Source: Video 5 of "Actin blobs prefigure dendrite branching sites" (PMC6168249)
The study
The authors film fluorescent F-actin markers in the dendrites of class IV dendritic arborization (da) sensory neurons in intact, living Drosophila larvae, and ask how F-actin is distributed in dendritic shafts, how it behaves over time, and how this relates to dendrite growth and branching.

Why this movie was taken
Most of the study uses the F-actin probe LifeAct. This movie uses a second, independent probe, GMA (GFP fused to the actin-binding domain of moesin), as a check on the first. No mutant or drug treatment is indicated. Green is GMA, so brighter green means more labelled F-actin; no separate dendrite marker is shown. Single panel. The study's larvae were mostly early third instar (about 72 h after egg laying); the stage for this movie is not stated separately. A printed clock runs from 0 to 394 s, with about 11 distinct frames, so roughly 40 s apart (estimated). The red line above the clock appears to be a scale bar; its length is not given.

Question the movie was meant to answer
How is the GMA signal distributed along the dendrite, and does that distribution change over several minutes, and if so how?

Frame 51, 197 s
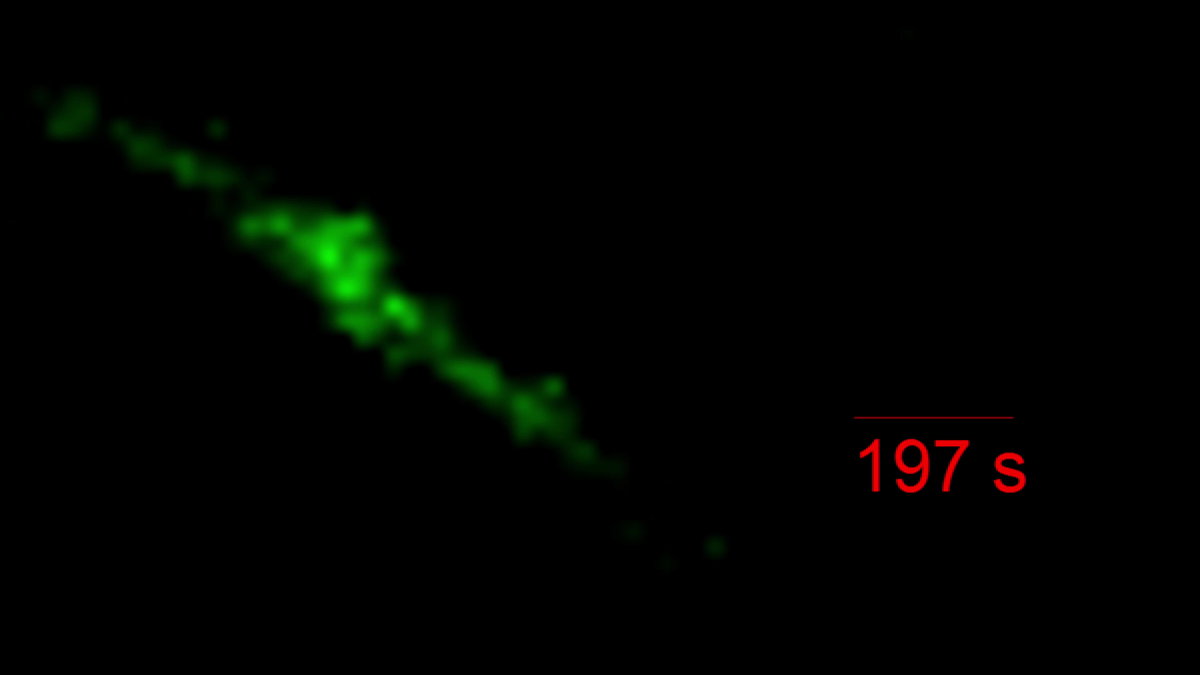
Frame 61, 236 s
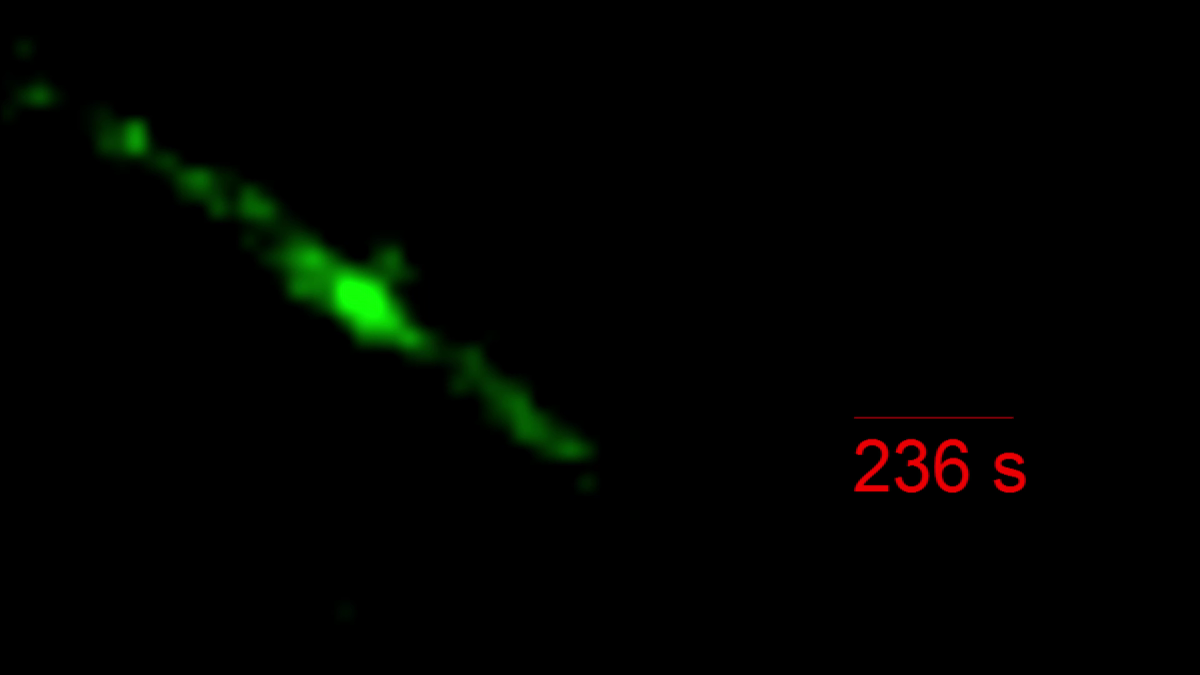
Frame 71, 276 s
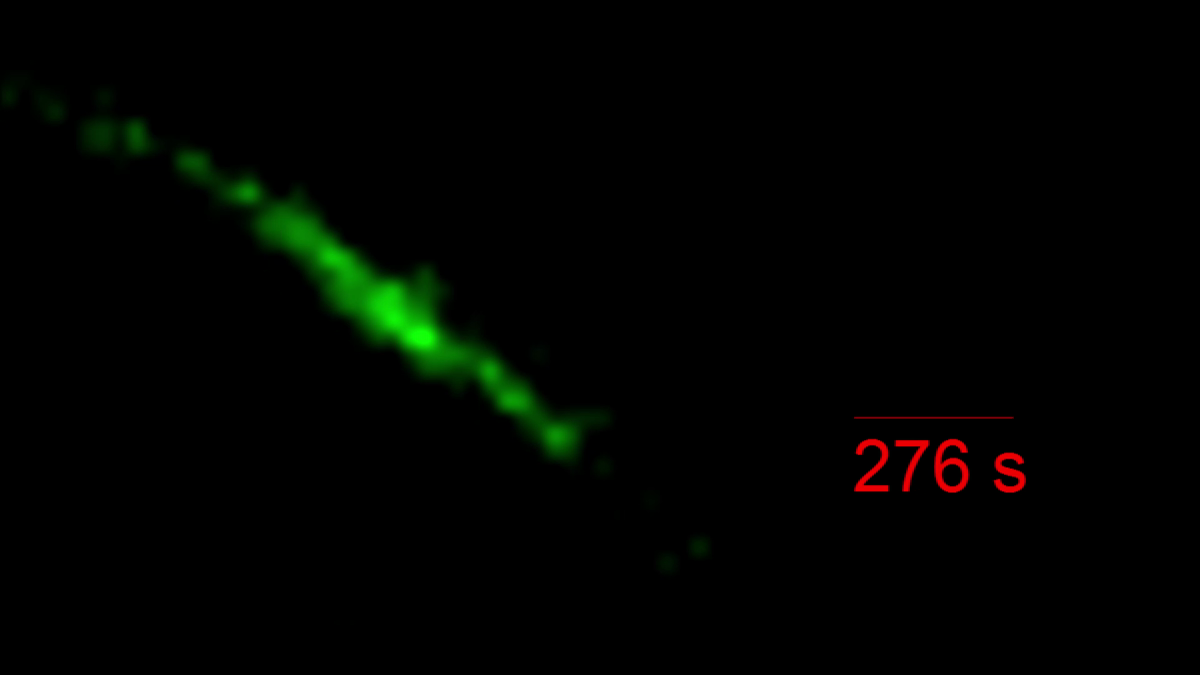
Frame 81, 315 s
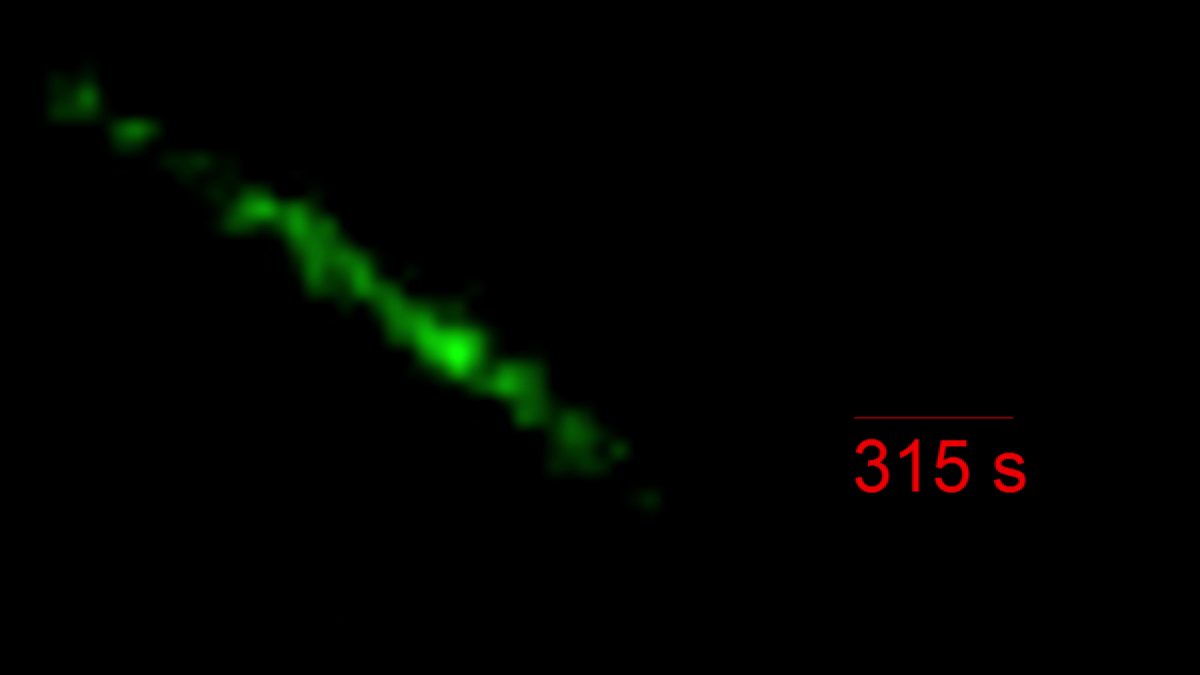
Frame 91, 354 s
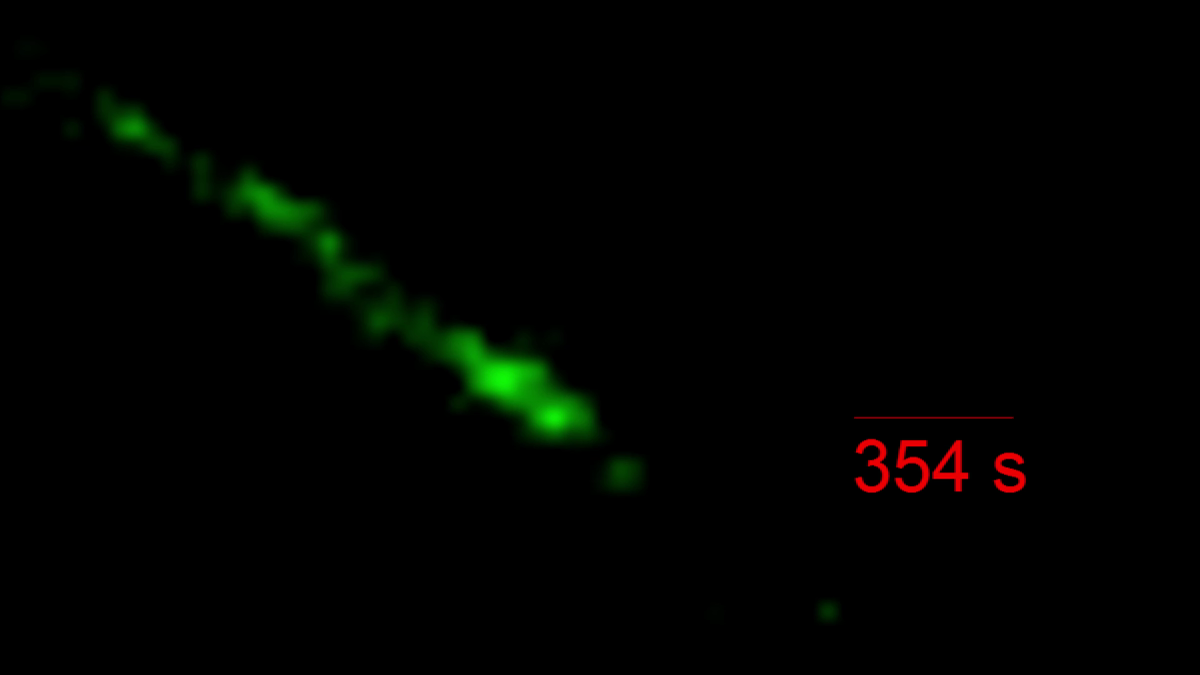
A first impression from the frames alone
The dominant F-actin pool shifts along the shaft in one direction at a nearly even pace for over two minutes while keeping its identity as the strongest region. Seen: from 236 s the strongest site lies further along in each frame, by roughly a third of the scale bar per 40 s, while a patch near the opposite end stays in place from 236 to 354 s. The stretch behind the pool weakens as it leaves (315 and 354 s). Inference: even steps in one direction are hard to get from random local turnover and fit a self-propagating assembly zone, directional treadmilling or transport. The last step is ambiguous, because the 394 s peak coincides with the farther focus of 354 s. Shifting actin enrichments are probably a theme of the study itself, so the less expected part is the steady pace and the thinning behind.

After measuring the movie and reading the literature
A dendrite's bright actin clump pauses, then travels
In one fly nerve-cell branch, the brightest clump of actin lingers for about two minutes and then shifts a few micrometres along the branch; the paper itself names this movement, measures it in many branches and pictures this very clip.

What fails comes first. The "nearly even pace" is not established: step sizes vary by 27 to 50% over only five intervals. Matching the pool's profile from image to image, which looked like strong support, is not: unrelated places match as well as r=0.90 in 10% of tries, and one of six best matches is backward when the search is widened. And before the run, the brightest site jumped backward, between 39 and 79 s.

What survives is simple. In one pool in one movie of 11 distinct images, the brightest site lingers near 2.2 to 2.35 scale bars from 79 to 197 s, then lies at 2.59, 2.82, 3.21, 3.62 and 3.90: five forward steps of five, at every smoothing tried. A minor patch near the opposite end stays put in the seven images where it is clear, including four of the main run, so stage drift does not explain it. Signal behind the pool falls several-fold by 354 s and partly returns at 394 s. The last step is ambiguous: two foci are present at 354 s, the final peak lies at the farther one, and fine detail does not carry over. If the scale bar is 2 um, as Fig S2C suggests, speed is about 1 um/min, below the GMA mean of 2.1 +/- 0.7 but inside the plotted spread.

This is the paper's own result. Fig S2C shows this clip with arrowheads on this pool and calls it anterograde actin blob propagation. The paper tabulates velocity, direction, splitting and stalling and says most stalled blobs disperse without branching. Videos 1, 2 and 4, chosen by the authors as examples, also show shifting blobs: a continuous track in Video 1, a jump in Video 4. In Video 10 the pattern is steadier with stabilised actin or cofilin knockdown, in line with Fig 3.

Mechanism is untested. Treadmilling, bulk movement of filaments and sequential local assembly could all give this sequence at 39-s sampling. The authors say the propelling force is unclear and that movement survives microtubule disruption. Velocity stays normal in G15S and tsr-RNAi, which counts somewhat against a simple assembly-limited motor; treadmilling assemblies are known in other cells. Photoconversion or speckle imaging with a membrane marker would decide.

Left as new is the uneven pace and temporary thinning of one blob. I score it low.

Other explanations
1. Bulk movement of preassembled filaments (about 30%). For: the authors say blobs move as an entity without trails; fine detail moves with the pool at 4 of 5 late steps. Against: the shape changes and the pool has two foci at 354 s. The profile correlations do not help either way. Microtubule motors are less likely.
2. Local patches lighting and fading in sequence (about 20%). For: 39-s sampling, two foci at 354 s, no detail match at the last step, an earlier backward jump at 39->79 s and a jump in V4. Against: 5 of 5 forward steps at every smoothing; V1, sampled every 2-3 s, shows a continuous track for a different blob with LifeAct.
3. Stage, larval or focus drift (under 5%). Against: minor patch fixed in 7 of 11 images including four of the main run. Focus change cannot be fully excluded without a membrane channel.
4. Travelling swelling of the dendrite at constant actin density (about 5%). For: the lingering pool is a wide bulge. Against: the moving pool is narrower and brighter. Not testable here.

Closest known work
Nearest: PMC6168249 (source, opened): same clip, same blob, same direction, population velocities; what is left as new is only the uneven pace and temporary thinning of one blob. PMC12516318 (opened, passages): motile LifeAct blobs in class IV dendrites that pause before branching; about Spire and branch initiation, not pace. PMC13400641 (opened, passages): actin assemblies moving by directional polymerization and disassembly in glioma cells, with a speckle test; cites related axonal work by the same group, which I did not open. PMC4805541 (opened, passages): actin waves at 2-3 um/min in cultured hippocampal neurites, nearly always anterograde. PMC8534399 (opened, passages): review; only the source citation was found. PMC6168268 (commentary): could not be opened.

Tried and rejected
Even pace: not established. Shifted-profile correlation: run against a null and withdrawn, because unrelated places reach r=0.90 in 10% of tries. Drift by cross-correlating the proximal shaft: unstable, discarded; replaced by the minor patch, clear in 7 of 11 images. Permanent depletion: rejected, signal partly returns by 394 s. Repeated frames: display holds only. Saturation: mainly the 236-s image. V10: unmatched intervals, rough contrast only.

